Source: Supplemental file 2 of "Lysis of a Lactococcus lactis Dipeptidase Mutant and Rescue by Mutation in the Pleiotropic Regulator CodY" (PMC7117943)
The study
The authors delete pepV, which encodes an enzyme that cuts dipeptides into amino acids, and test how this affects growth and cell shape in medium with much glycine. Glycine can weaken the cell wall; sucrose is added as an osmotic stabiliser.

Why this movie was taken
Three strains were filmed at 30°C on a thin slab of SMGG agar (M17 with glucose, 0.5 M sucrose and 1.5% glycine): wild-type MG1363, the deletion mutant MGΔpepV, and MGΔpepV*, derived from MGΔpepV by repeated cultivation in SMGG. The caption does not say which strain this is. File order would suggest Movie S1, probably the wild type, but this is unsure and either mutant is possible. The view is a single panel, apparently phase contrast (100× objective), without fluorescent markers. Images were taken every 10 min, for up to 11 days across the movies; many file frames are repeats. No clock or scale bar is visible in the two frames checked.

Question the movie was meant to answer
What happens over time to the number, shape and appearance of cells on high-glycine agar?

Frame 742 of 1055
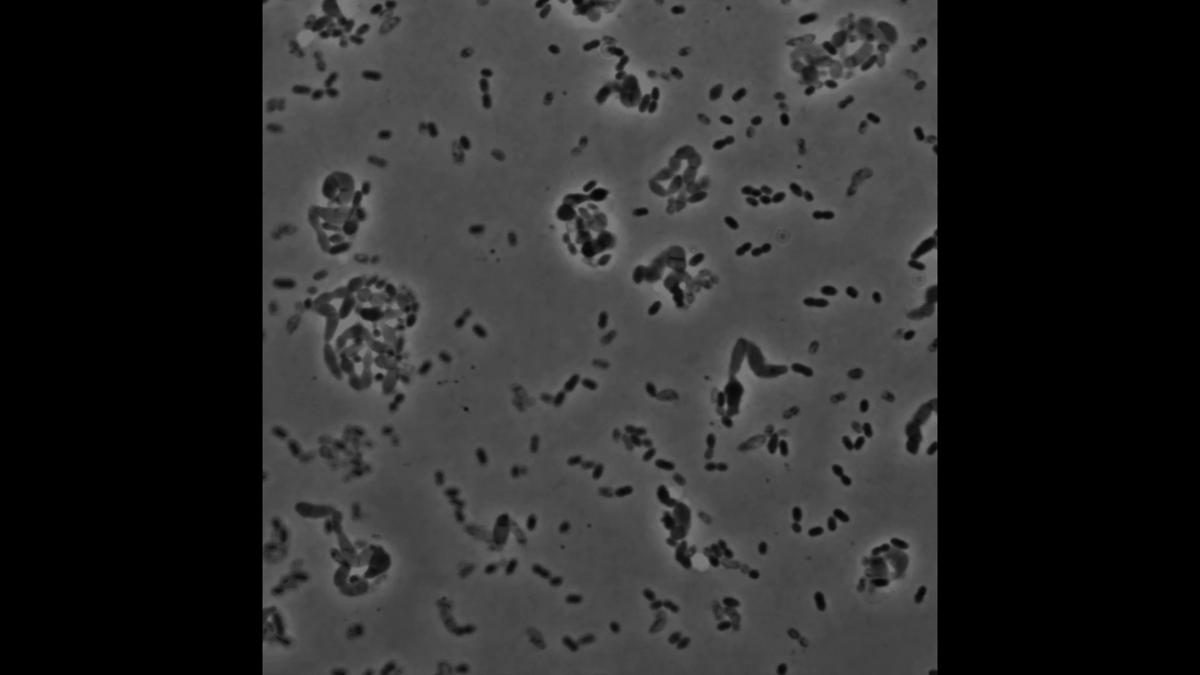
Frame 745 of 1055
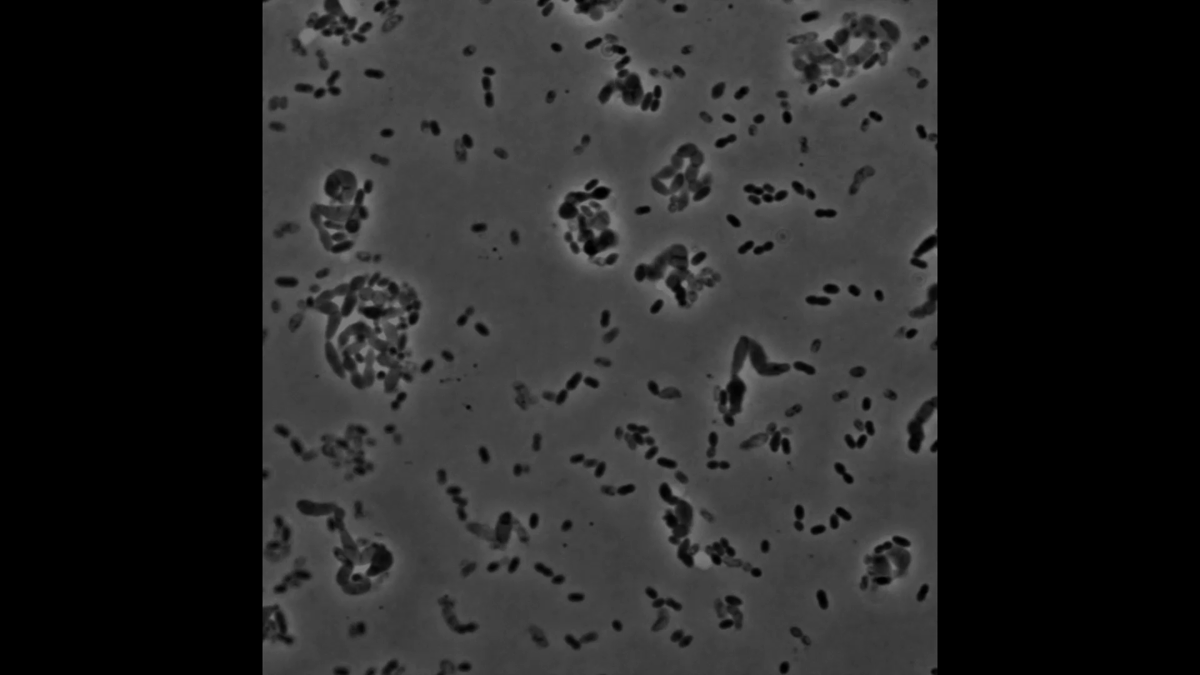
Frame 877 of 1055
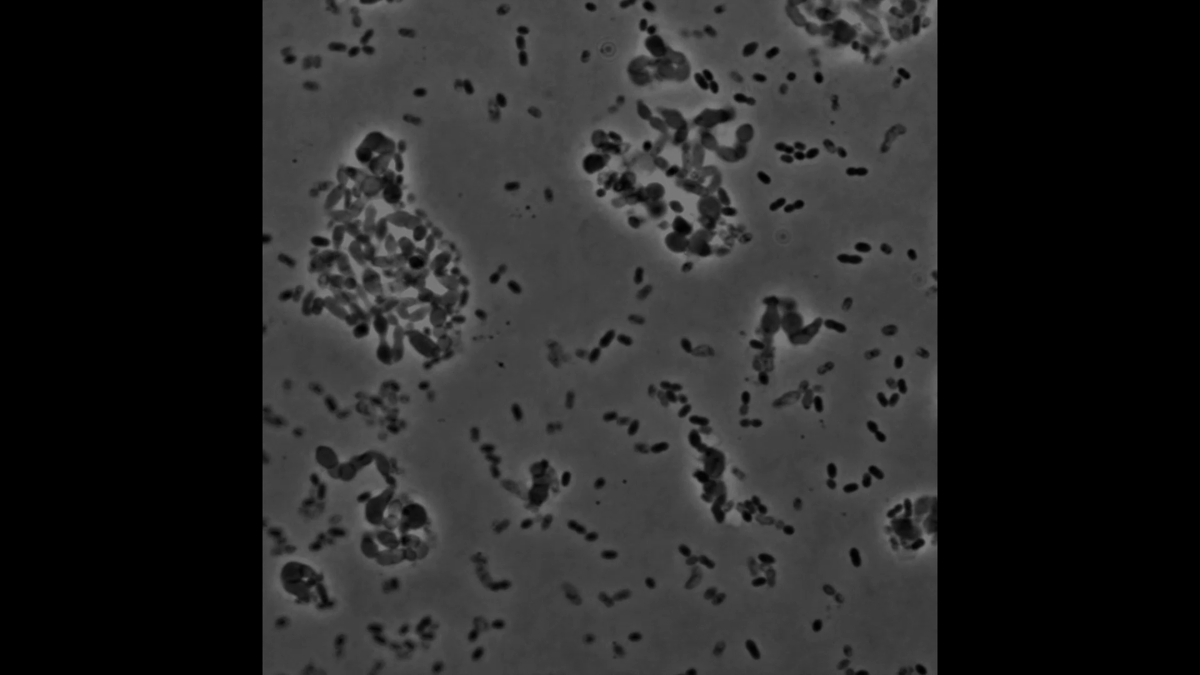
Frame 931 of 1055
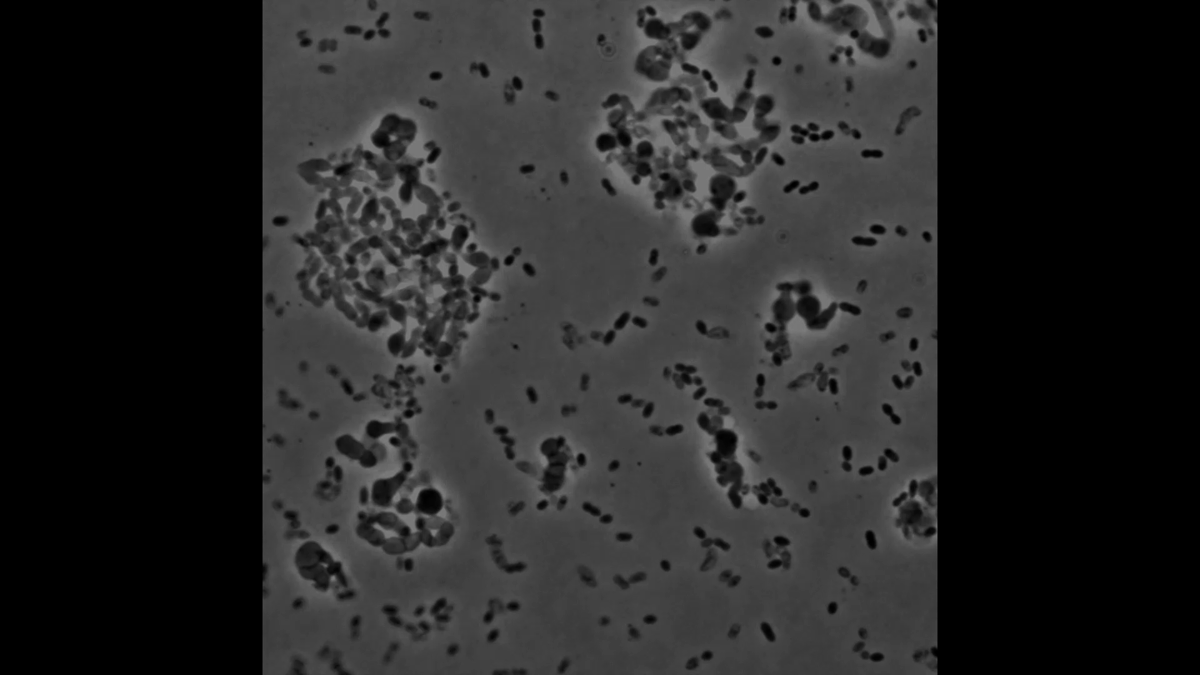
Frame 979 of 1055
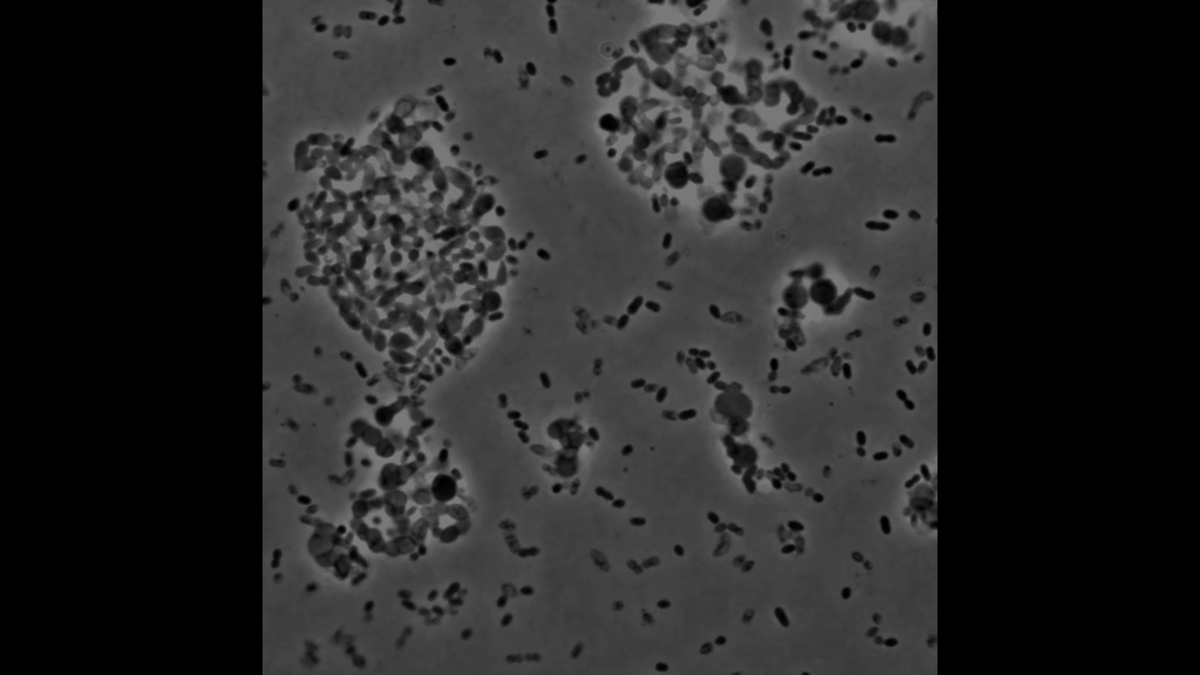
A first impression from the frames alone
Separate lineages begin visible multiplication within the same broad window. Seen: after about two days of little multiplication, the left cluster, the looped middle body with its neighbours, and the top-right group all become many-celled between about 753 and 903. The lower-left group follows by about 979. Inference: rare independent mutations would be expected at scattered times, so rough synchrony favours a shared cause: slow acclimation, or a change in the slab such as glycine use, acidification, or amino acids released by lysis. Frames cannot separate these, and only a few lineages are visible.

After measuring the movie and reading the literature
Late colonies were already growing before day two
Bacterial colonies that seem to burst into growth together around 50 hours had in fact been enlarging for hours: all ten lineages that could be followed from early on had gained clear new area between 15 and 43 hours, at widely different times.

Two limits come first: I did not count cell segments, so the start of division is untested, and only one field of this strain exists to examine.

The first reader saw several groups become crowded between about 50 and 65 hours. That crowding is real, but growth does not begin then. Fig 5C shows that the film is the adapted mutant MGΔpepV*, which already carries a stable codY change. The legend's 2 hours per second fixes the clock.

After correcting drift, I recorded when each patch of agar first became persistently occupied. Using 400 new pixels, a level that none of six non-growing control boxes reached, 10 of 11 lineages followed from early on passed it in view, all before 50 hours and spread from 15 to 43 hours; the eleventh left view. Top-right passed at 22 hours and the three upper-central pieces at 30-37. Lower-left and the upper-left piece were already long at 36 hours, and the main left group curved and elongated between about 24 and 32 hours, but these could not be timed by area. One lineage that entered late passed only at 55 hours.

Some measurements go the other way. A smaller threshold of 150 pixels puts 7 of 11 starts at 22-28 hours, although three of six controls also crossed it, two of them by 35 hours. In the six lineages measurable throughout, the spread is 12 hours at 150 pixels, 21 at 400 and 10.5 at 1,600, so late starters partly catch up. Four of seven lineages grew faster at 50-60 hours than before; three did not. Fusion of neighbours could cause this, or a shared late change could; I did not separate them.

By 30-40 hours only 8 to 19 of 91 clumps had grown. Larger clumps did so more often (strict test 5 of 15 against 3 of 76), but they also contain more cells, and the excess over chance per cell is unclear.

Wild type grew at once and MGΔpepV lysed, so neither tests repetition. The paper reports this strain's regrowth after 40 hours and pictures one of these groups enlarging at 24 hours, without lineage timing. Mixed survivors and non-growers are known in L. lactis under ampicillin (PMC6614399) and in yeast after a nutrient shift (PMC12642563).

I therefore favour staggered, slow recovery. The reason cells differ, and whether division later switches on together, remain untested.

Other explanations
1. Shared change in the slab that hastens growth or division late, about 20% and possibly additional to staggered starts. For: convergence by 1,600 px, 4 of 7 faster at 50-60 h, short segments seen in several groups at 53-66 h. Against: 10 of 10 already growing before 50 h; 3 of 7 not faster; E swells into spheres; most neighbours inert. pH, glycine and amino acids were not measured.
2. Local help within clumps, about 15% as contributor. For: growers 11 of 15 larger clumps against 8 of 76 smaller (loose); strict 5 of 15 against 3 of 76, Fisher p = 0.003. Against: larger clumps hold more cells; chance per cell predicts 2.7 of 15, observed 5, not clearly more.
3. New mutation in each lineage, below 5%. The strain already has a stable codY mutation and 8-19 growing clumps among about 196 cell-equivalents is too many for rare mutation. No sequencing of these colonies, so untested directly.
4. Artefact as the whole cause, below 5%: drift and jumps are large, but 0 of 6 control boxes reached 400 px.

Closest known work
PMC7117943 (source, opened) is nearest: same film, same late regrowth; left over is the timing per lineage and the fraction growing, in one field. PMC6614399 (opened at keyword passages): L. lactis MG1363 under ampicillin holds persisters and non-growing cells without resistance; measured by plating and staining, not lineage lag on glycine. PMC12642563 (opened at keyword passages, preprint): yeast recoverers with variable lag and arresters; different organism and stress. PMC7528005 (not opened, search abstract only): colony time-lapse to infer growth resumption.

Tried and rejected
Raw dark area in fixed boxes: masks small growers and loses moving ones. First arrival map: inert cells appeared to grow through registration creep, replaced. The 150 px onset as main measure: too near the control boxes, replaced by 400 px from the same output. My earlier claim that the spread simply narrows from first growth to 1,600 px: withdrawn, 11.9 against 10.5 h in the same six lineages. My earlier statement that the left group was already swollen on entry: withdrawn. A check printed nothing.

